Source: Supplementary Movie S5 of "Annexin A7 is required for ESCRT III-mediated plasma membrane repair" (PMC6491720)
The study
The authors injure the plasma membrane of cultured human cells with a focused laser pulse, film the response live, and test what the calcium- and phospholipid-binding protein annexin A7 (ANXA7) does in it.

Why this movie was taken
It follows ANXA7 and the calcium-binding protein ALG-2 together in one injured cell. The cell is an MCF7-p95ErbB2 breast cancer cell whose own ANXA7 gene was disrupted by CRISPR (A7-CRISPR), made to express full-length ANXA7-RFP (red) and ALG-2-GFP (green). Overexpressed ANXA7-RFP tends to form unspecific aggregates, seen as red puncta. Single merged panel, spinning-disk confocal, 63x objective, 37 °C, medium with 2 mM calcium. The laser hits a region of 1–2 µm² for up to about 100 ms; in this assay filming starts before injury, with an image every 4–10 s. The exact injury time and site are not given for this movie. The printed clock runs from 0 to about 20 min 45 s. Scale bar 3 µm.

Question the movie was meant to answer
Where are ANXA7 and ALG-2 before and after a laser injury, and what happens to them and to the cell edge over time?

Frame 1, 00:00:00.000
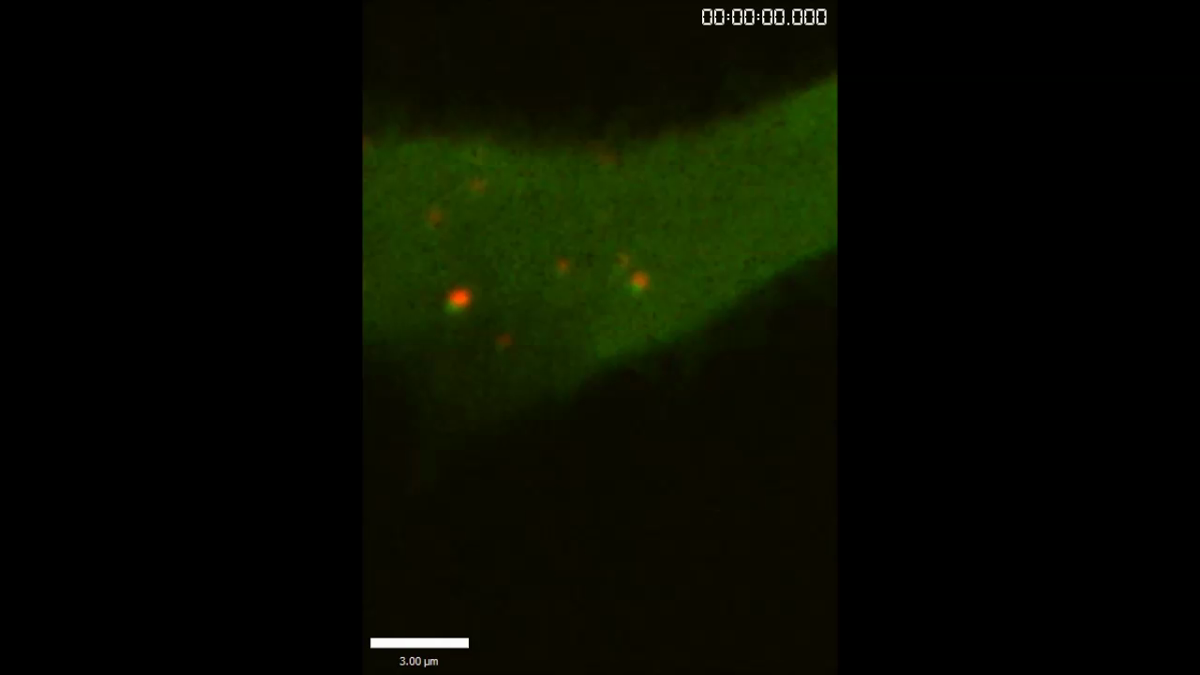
This cell appears to be at rest, with its plasma membrane still separating a low-calcium cytosol, typically around 100 nM, from medium holding 2 mM. A hole in the membrane would let calcium flood in, and that influx is both the danger and the signal for repair. ANXA7 has a core that binds acidic phospholipids when calcium rises, and a long proline-rich N-terminus that can bind ALG-2. ALG-2 is an EF-hand protein that exposes a binding surface at micromolar calcium. In other work, ALG-2 brings in ALIX and ESCRT-III, which can pinch off damaged membrane. The laser will test whether the two proteins gather together at a wound; with endogenous ANXA7 disrupted, the tagged protein is the main ANXA7 available.

For now ALG-2 is spread through the cytosol, fainter toward one margin, where the cell probably thins, and neither protein builds up along the cell edges. Bright ANXA7 puncta, most likely overexpression aggregates, catch the eye, but they hold under a tenth of the ANXA7 signal here. Most of it is diffuse, and although some could be spill-over from ALG-2-GFP, a soluble ANXA7 pool is probably ready to respond. Two of the brighter puncta carry a small ALG-2 spot at one side, which may be weak association at resting calcium or channel misalignment. I see no sign of a wound yet.

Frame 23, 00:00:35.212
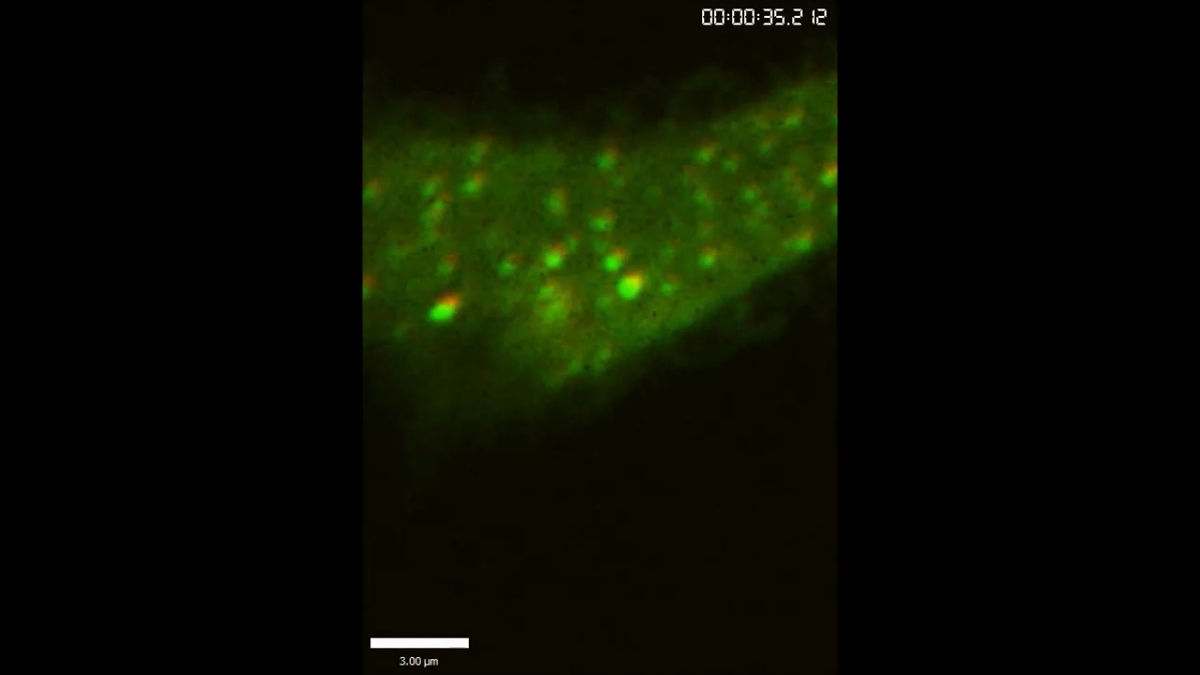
The cell has almost certainly been injured between about 5 and 10 s. ALG-2 is still diffuse at 5 s, but by 10 s it sits on puncta across the whole visible cell, while the cytosol between them has lost only about 15%. That loss is made good by about 30 s although the puncta keep brightening, so ALG-2 must also be arriving from outside this optical section. Such a fast, cell-wide switch fits a calcium wave that opens ALG-2's binding surface, with diffusion doing the rest. ALG-2 loads most heavily onto the two large ANXA7 puncta, so these aggregates can still bind it. Many smaller puncta follow, most carrying both proteins, probably as ALG-2–ANXA7 complexes, perhaps on vesicles.

ALG-2 also marks a small elongated patch near the thin margin as early as 10 s, and this patch then brightens steadily. ANXA7 follows, becoming distinct there by about 15–20 s, so ALG-2 is the first of the two to be seen at this candidate wound. It could still be membrane just out of focus; the site remains unproven. A faint ALG-2-bearing veil spreads beyond the nearby edge, perhaps a bleb or thin protrusion.

The same offset on nearly all puncta now favours channel misalignment over one-sided binding.

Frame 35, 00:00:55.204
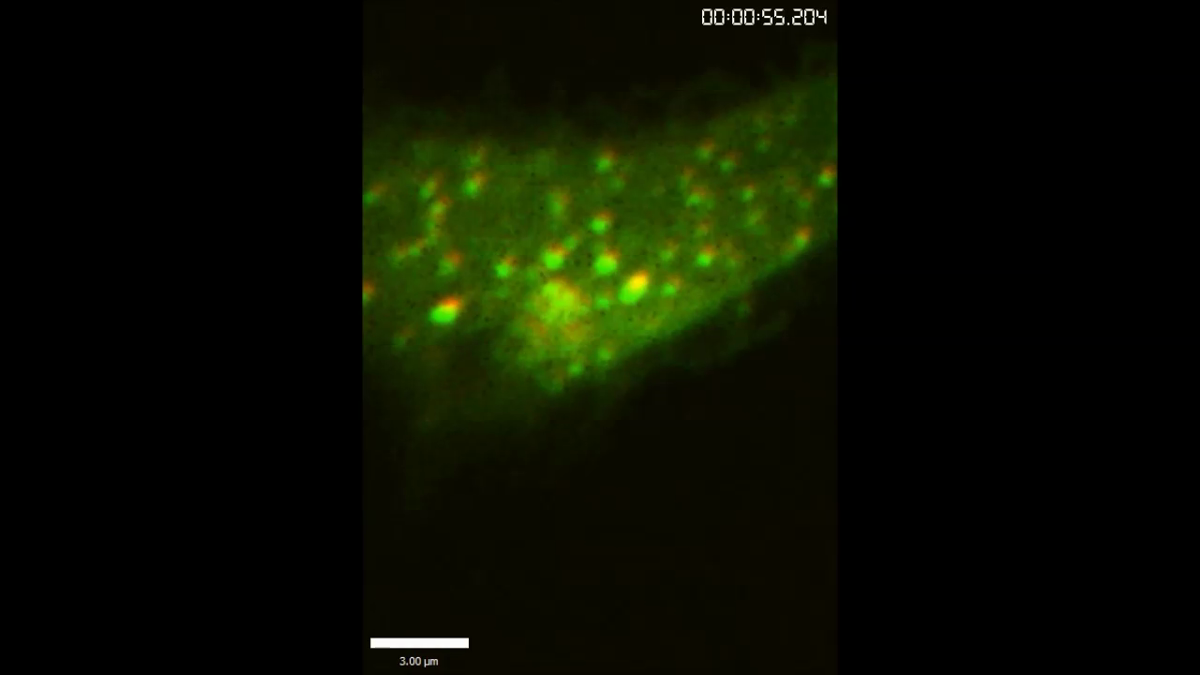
ANXA7 and ALG-2 are now concentrating together in one place. The patch near the thin margin brightens steadily over these 20 s and spreads to roughly 2 µm across, making it the best candidate for the wound region. A focus shift, which might also sharpen some puncta, could contribute, but it would not easily explain such a selective gain. Lingering local calcium probably holds ANXA7 on acidic phospholipids of damaged membrane, and ANXA7 may help retain ALG-2. ALG-2 was visible there first, however, and in reconstituted membranes it binds acidic lipid directly when calcium is present [PMC9436306], so it need not depend on ANXA7 to arrive. Either way ALG-2 is placed where it could bring in ALIX and ESCRT-III, which are not labelled here.

Puncta elsewhere keep their ALG-2, and several gain more, so the cell-wide response has not reversed. Since injury the total signal in this optical section has risen about 1.7-fold for ALG-2 and twofold for ANXA7. I see no puncta streaming in, so most of the supply is probably soluble protein or unresolved vesicles from deeper in the cell or beyond the view. The neighbouring large aggregate elongates and its two signals overlap more, perhaps through rotation or contact with another aggregate. The nearby cell edge holds, with no collapse or clear shedding.

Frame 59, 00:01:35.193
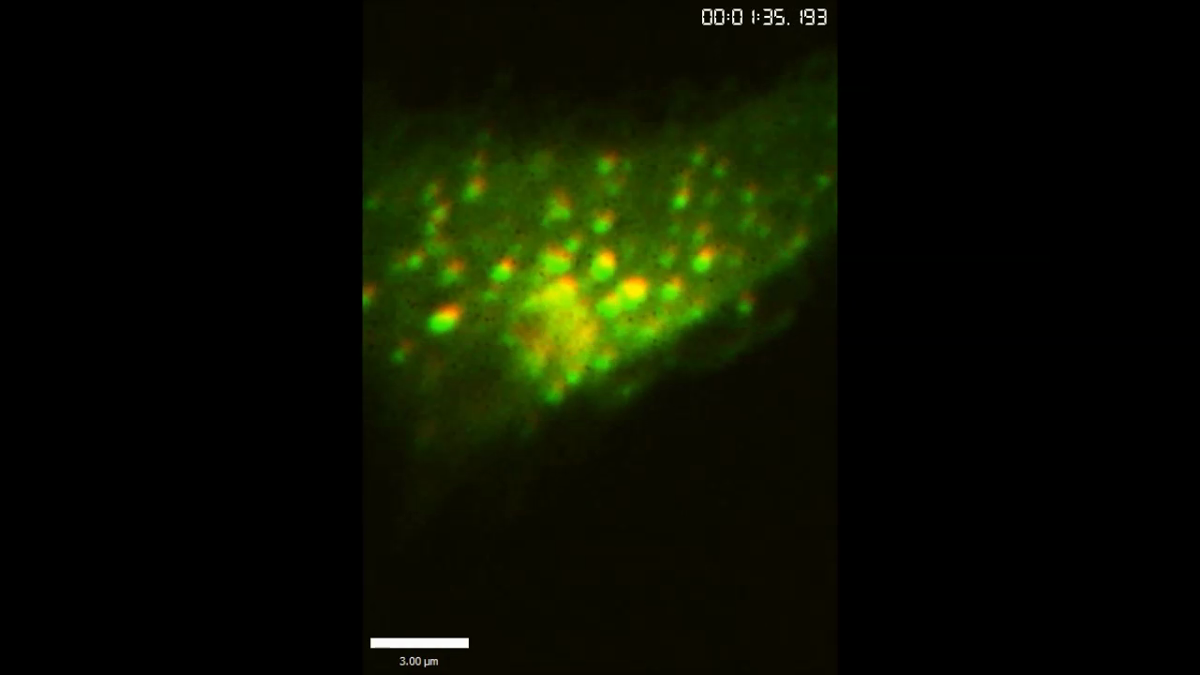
Both proteins are still accumulating at the suspected wound region. Over these 40 s the patch spreads to nearly 3 µm across, and ANXA7 gains noticeably relative to ALG-2. ALG-2 switched within seconds, so ANXA7 may be the slower partner, building up on acidic phospholipids as damaged membrane is drawn together or folded. The sustained, local gain makes a focus shift a weaker explanation, though the wound site is still not proven.

Nearby puncta also gain ANXA7 and ALG-2, including those along the adjoining margin, while the arm of the cell farthest away dims and its puncta fade. That pattern suits capture of a shared soluble pool near the injury, although tilt or thinning of the cell could contribute. One ALG-2-rich punctum comes to abut the large aggregate, but I see no fusion with the patch.

Faint loops outside the main edge look more like blebs or thin membrane folds. The main edge itself holds, with no clear shedding.

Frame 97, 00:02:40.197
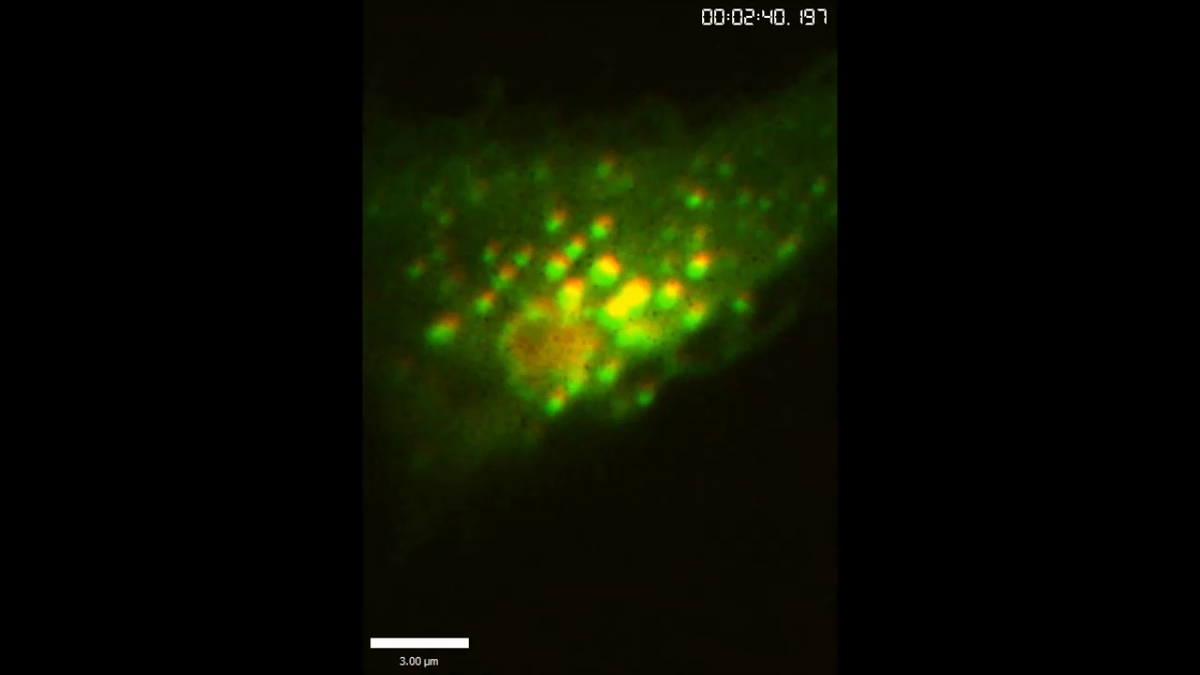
The suspected wound region is changing from a mixed accumulation into a rounded, roughly 3 µm body in which ALG-2 and ANXA7 no longer match. ALG-2 declines in the interior, mostly after about 2:05, and stays strongest around the periphery, while ANXA7 persists inside. Local calcium may be falling, so that ALG-2 releases first, or ALG-2 may be moving to the periphery and neighbouring puncta. Channel misalignment could exaggerate the rim on one side, and a domed or folded membrane shifting through focus could also give this pattern.

Around this body, the large aggregate and its ALG-2-rich neighbour join into one elongated, brighter mass by about 2:20, and the diffuse ALG-2 beside them condenses into a compact body. Puncta farther away shift slightly toward the region or fade, which fits continued concentration near it, with some bleaching possible. A punctum carrying both proteins becomes distinct in the peripheral fold, but I see no detachment, and the main edge holds.

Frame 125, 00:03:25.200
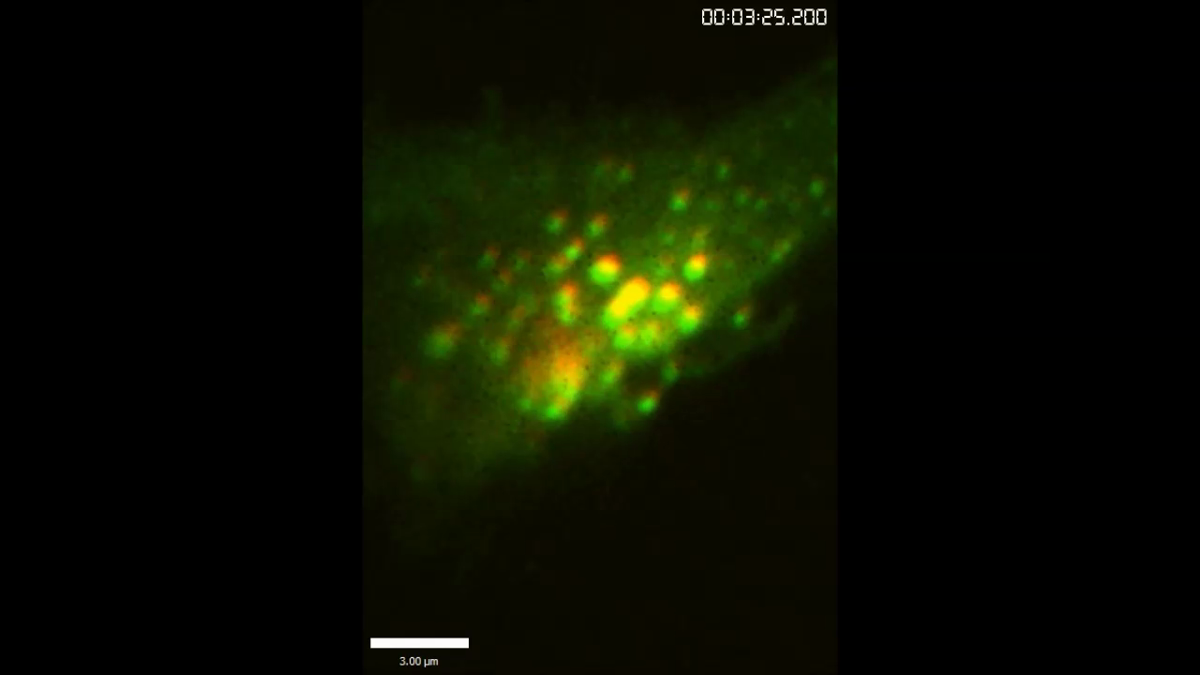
The suspected wound region is now contracting, and its ordered core-and-rim arrangement is breaking up. By about 3:00 ANXA7 gathers into a brighter focus on the side facing the large aggregates. Over the next 25 s the ALG-2 rim on the opposite side breaks up and fades, leaving a ragged, elongated mass about 2 µm wide, closer to the cell margin. ANXA7 probably draws or folds the damaged membrane together, although a domed membrane sinking out of focus could look similar. ALG-2 overlaps ANXA7 again in the bright core, which weakens my earlier idea that ALG-2 simply releases first as calcium falls.

Around it, ALG-2-rich material resolves into separate puncta, both below the large aggregate and between the contracting mass and the punctum above it. These could be vesicles or protein condensates. Puncta on the far side keep fading. In the peripheral fold, a dark gap widens beside its punctum, suggesting that the fold is bowing outward, but it stays attached and I see no shedding.

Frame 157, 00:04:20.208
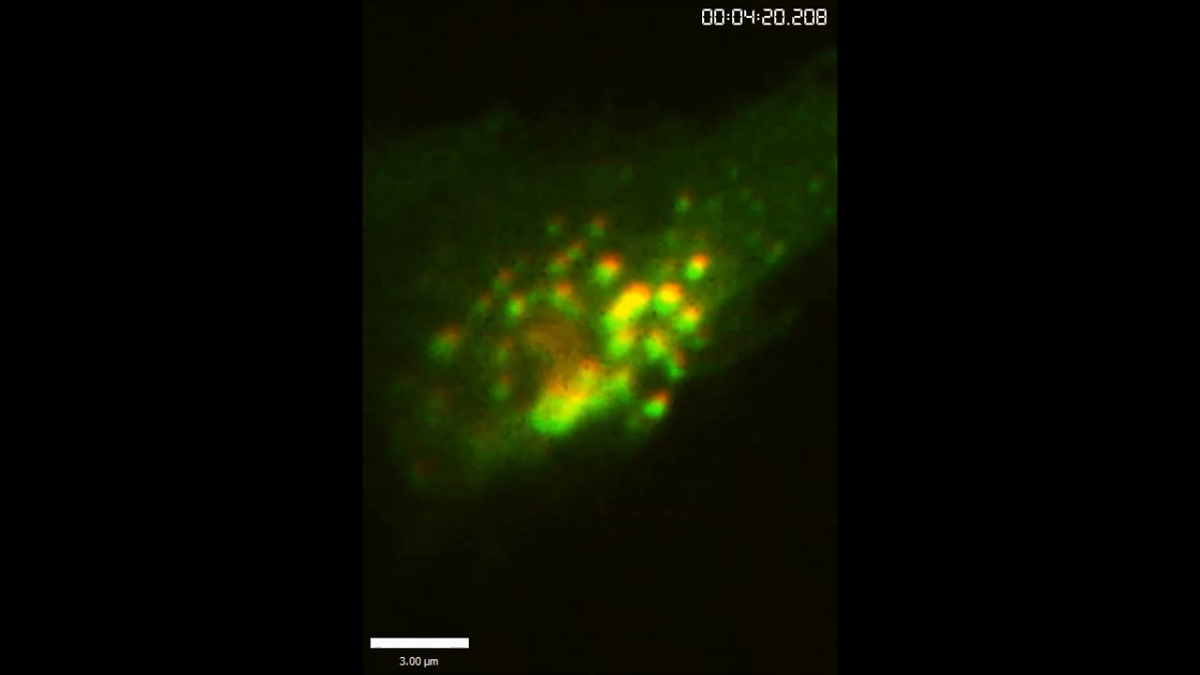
The suspected wound region is separating into two parts. ALG-2 and ANXA7 condense into a dense band along the cell margin, while a rounded haze about 2 µm wide, rich in ANXA7 but poor in ALG-2, remains on the inner side. The split starts around 3:45 and is clear by 4:10. The band then lengthens to about 3 µm, reaches the neighbouring puncta, and regains strong ALG-2 at its marginal end. This is probably damaged membrane being gathered into a fold or plug, with ANXA7 linking membranes and ALG-2 loading where calcium remains high or where ESCRT-III may be needed. The haze could be folded membrane out of focus, or ANXA7 held without ALG-2.

The surroundings are also drawn in: a punctum near the peripheral fold travels over 1 µm toward the cluster, and the fold's outer loop fades. This suggests cortical contraction or membrane retraction, and argues against continued outward bowing. Diffuse ALG-2 between the cluster and the opposite edge drops by more than a third, as if that cytoplasm is thinning or being emptied. In the far arm the puncta keep fading but the diffuse ALG-2 has stopped falling, so the loss is no longer cell-wide. I see no shedding.

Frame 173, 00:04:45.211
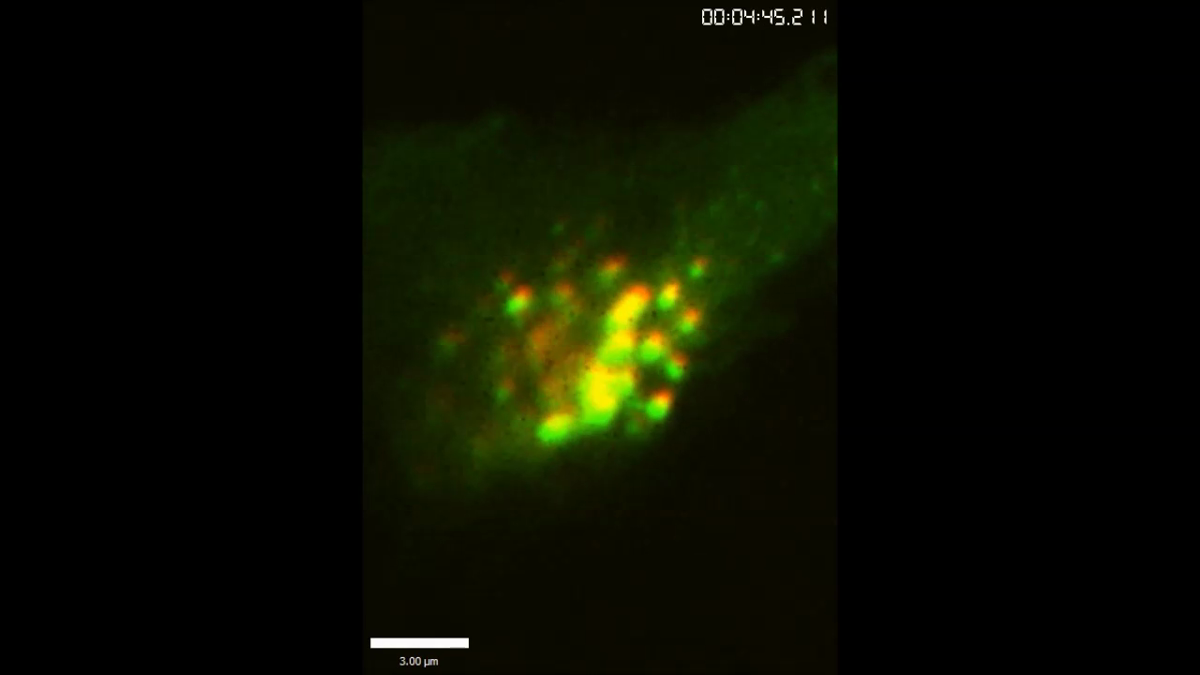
ANXA7 and ALG-2 are now being compacted from a continuous band into denser, separate bodies. Between 4:20 and 4:30 the band narrows and brightens, and by 4:40 a constriction divides it. By 4:45 a core 1.5–2 µm across, strong in both proteins, abuts the chain of large aggregates, while a smaller ALG-2-rich body remains at the cell margin with only a dim link between them. Contraction or annexin-driven folding of damaged membrane could do this. So could condensation of the proteins themselves, as purified ANXA7 forms spherical condensates [PMC10634317]. The division resembles an early step toward excision, but I see nothing leave the cell.

The ANXA7-rich haze shrinks and breaks into patches as the core brightens, so it may be feeding the core, though loss of focus is possible. Several puncta farther inside and beside the chain also shrink or fade, while one on its inner side brightens. The chain's members touch but remain distinguishable, so contact is clearer than fusion.

The response now reaches the far side of the cell: diffuse ALG-2 in the cytoplasm behind the opposite edge falls by about 40% in these 25 s, which suggests that strip is thinning as the cell contracts.

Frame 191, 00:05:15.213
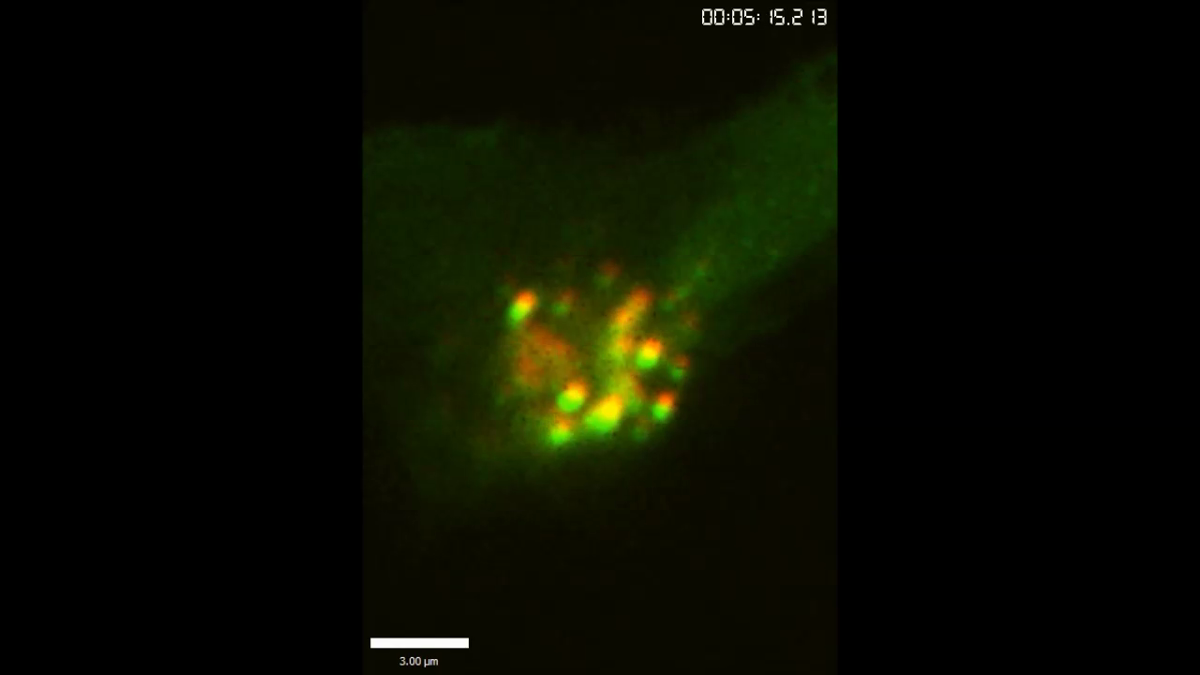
The dense ANXA7–ALG-2 core is breaking up rather than compacting further. By 4:55 it opens into a fork, and between 5:00 and 5:10 its inner limb pinches into a separate body about 1 µm across that carries both proteins and moves slightly inward. The rest shrinks to a wedge at the cell margin. This could be folded membrane resolving into vesicles or a condensate dividing. The new body stays inside the cell, so it is not evidence of ESCRT-III shedding.

The ANXA7-rich haze gathers again into a rounded body about 2 µm wide by 5:00, then turns angular, so my idea that it was being used up to feed the core now looks doubtful. The large aggregate chain thins and dims, losing ALG-2 more than ANXA7 at its inner end. In the far arm, ALG-2 puncta fade while the diffuse ALG-2 begins to rise. Puncta giving up ALG-2 to the cytosol is what falling calcium would produce, although thickening or a focus change could contribute. Between the arm and the rest of the cell, the strip behind the opposite edge stays thin and poor in ALG-2.

